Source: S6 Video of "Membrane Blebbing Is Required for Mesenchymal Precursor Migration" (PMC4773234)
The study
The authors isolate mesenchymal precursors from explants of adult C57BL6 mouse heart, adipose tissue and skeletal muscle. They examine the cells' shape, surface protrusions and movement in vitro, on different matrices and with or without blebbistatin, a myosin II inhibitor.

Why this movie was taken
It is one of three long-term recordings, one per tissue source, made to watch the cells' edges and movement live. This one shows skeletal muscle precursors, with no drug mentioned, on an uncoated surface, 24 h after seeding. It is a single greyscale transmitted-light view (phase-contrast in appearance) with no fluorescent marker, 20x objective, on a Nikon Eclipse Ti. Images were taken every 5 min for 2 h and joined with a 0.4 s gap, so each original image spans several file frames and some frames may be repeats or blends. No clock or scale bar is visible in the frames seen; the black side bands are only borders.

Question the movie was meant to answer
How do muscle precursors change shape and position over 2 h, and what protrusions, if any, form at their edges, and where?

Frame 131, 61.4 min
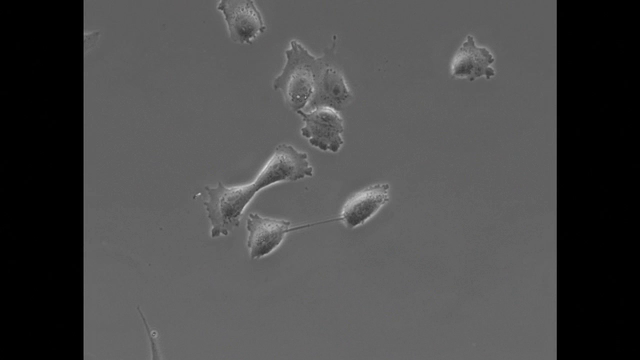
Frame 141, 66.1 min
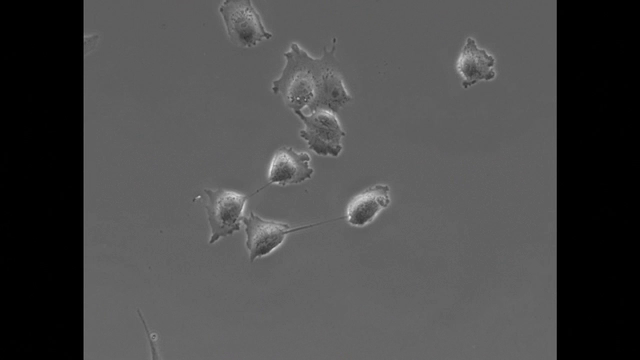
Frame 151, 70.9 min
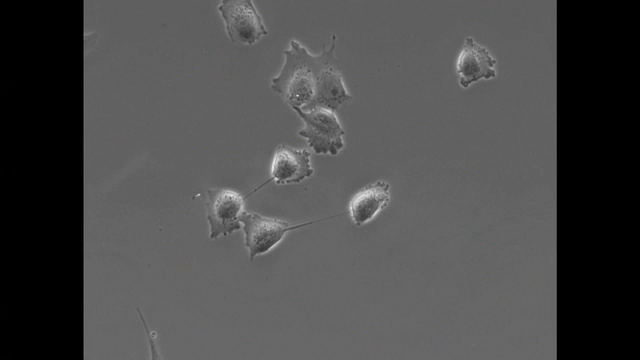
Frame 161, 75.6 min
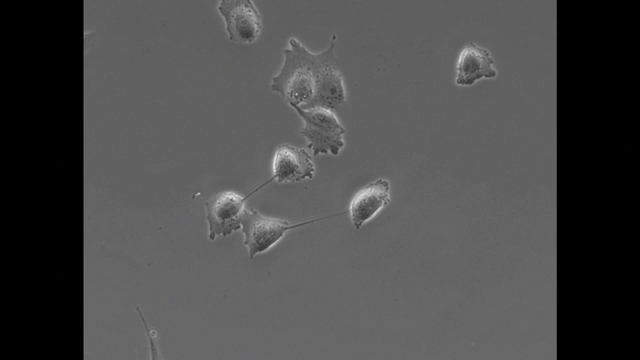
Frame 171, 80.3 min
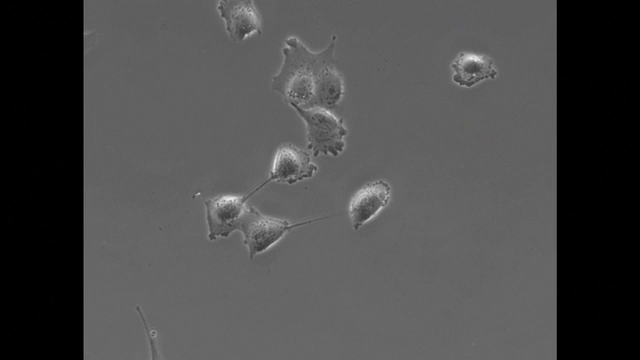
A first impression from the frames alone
Both cells of the upper pair collapse their bridge in one recorded step, leaving a bead where the waist was. Seen: at 64.7 min the pair has a broad two-armed bridge; by 66.1 min both arms have withdrawn into rounded bodies, while most outer margins hold and a thin straight link with one dark bead remains at the former waist. The lower pair collapsed in a similar all-or-none way at about 14 min, but mainly from one side. Inference: the broad bridges were held by a few critical adhesions around a pre-existing thin core, perhaps a midbody bridge, so failure is a catastrophic release under myosin tension rather than gradual thinning. Loss on both sides in one step suggests the two arms carried a shared load, though 5 min sampling hides the order.

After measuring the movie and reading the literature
Joined muscle cells uncover their beaded thread
In two of two joined pairs of muscle precursor cells in one movie, the broad neck between the cells was gone by the next picture five minutes later and a thin beaded thread, probably the leftover link of a cell division, was left in its place.

First, what is not shown. There is no midbody, tubulin or adhesion label and no live drug test, and pictures are five minutes apart. Critical adhesions, myosin tension and a load shared by the two arms are therefore untested. The one available check on a pre-existing core, looking for the bead inside the neck beforehand, did not find it.

What is seen is real. In two of two waist-joined pairs, a broad neck is replaced by a thin beaded thread within one recorded interval. The movie is 26 images held for ten frames each, and the upper event falls at file frame 141. There the body across the inner waist narrows from 7-12 px to about 2 px, and both cells' arms withdraw. A single bead then stays for five images where the waist had been. Stage movement of about 2 px is too small to explain it. The thread persists; its exposed part grows to 32.5 px and shrinks to about 8 px as the left cell extends back along it. The lower pair shows the same change between images 3 and 4, though which side moved is unclear.

The simplest account is two pairs of recently divided daughters whose spread arms lay over a midbody bridge and were then retracted. The muscle movie S3 has a similar beaded link, but with its bead near one end, and no division is seen. A retraction fibre or other tether remains possible.

Several results speak against a special 'catastrophic' mechanism. The upper waist had been drawn into a longer neck over the two preceding intervals. The size of the local change is matched by a lone blebbing cell in the same movie. Most tellingly, a solitary adipose cell in S4 loses its tapered tail just as abruptly, in one interval, with no partner. Sudden loss is therefore ordinary tail retraction at this sampling, and a shared load is not needed. The left cell also met a neighbour during the same step, which could contribute but does not explain the opposite cell or the lower pair.

The source paper, in the passages searched and in every figure and supplementary figure except Fig 4, does not report this. The nearest paper opened, PMC9730121, already describes daughters migrating apart on a tensed midbody bridge; PMC5823655 describes such bridges stretched to rupture. What remains new is only the description in these two pairs, and the re-covering in one. Interest is low.

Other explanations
1. Retraction fibre or tunnelling-type tether between two touching cells, bead a swelling or migrasome. For: such threads are generic, and no pre-existing core could be detected. Against: one compact bead per thread, in 2 of 2 pairs. About 20-25%.
2. Contact with the lower-left neighbour triggered it. For: the gap is clear in image 14, nearly closed in 15, broadly joined by 18. Against: the upper-right cell withdrew too; the lower pair (1 of 2 events) and the lone S4 cell needed no such contact. Sole cause about 10%, contributor about 25%.
3. Stage jolt or focus change: 2 px jitter; a larger shift at image 6 (3.7 px) gave no collapse. Under 5%.
4. The two arms withdrew independently or in sequence within 5 min: not excluded, about 60%; a lone arm can do the same.

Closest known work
Nearest: PMC9730121 (opened, passages), review. Same: daughter cells, including Swiss 3T3 fibroblasts, respread, migrate apart and pull on a thin midbody-containing bridge. Left as new: only the description, in 2 pairs, of a broad neck giving way to the beaded thread in one interval, with partial re-covering in the upper pair; not found in the passages read.
PMC5823655 (opened, passages): fibroblasts stretch the bridge by migration until it ruptures. Same: traction on a daughter bridge. Differs: no rupture identified here.
PMC5988567 (not opened, abstract): adhesions disassemble at a collision; bears on the contact rival.
PMC9786993 (not opened, abstract): swellings on retraction fibres; bears on the tether rival.

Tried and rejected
Outer-width scan saturated by halos. First segmentation failed on background drift; a fitted background still merged neighbouring cells, so pair areas were not used. Whole-field registration near image 15 was biased by moving cells; a debris dot was used instead. A halo-inclusive width profile was too noisy in the upper neck before collapse (minima 0.75-7 px) to show thinning or its absence. The pre-collapse bead search did not find the bead. The local-change screen did not mark the event as unusual and was swamped in S5 by floating objects. Shared load as a necessary cause was dropped after the S4 lone cell.

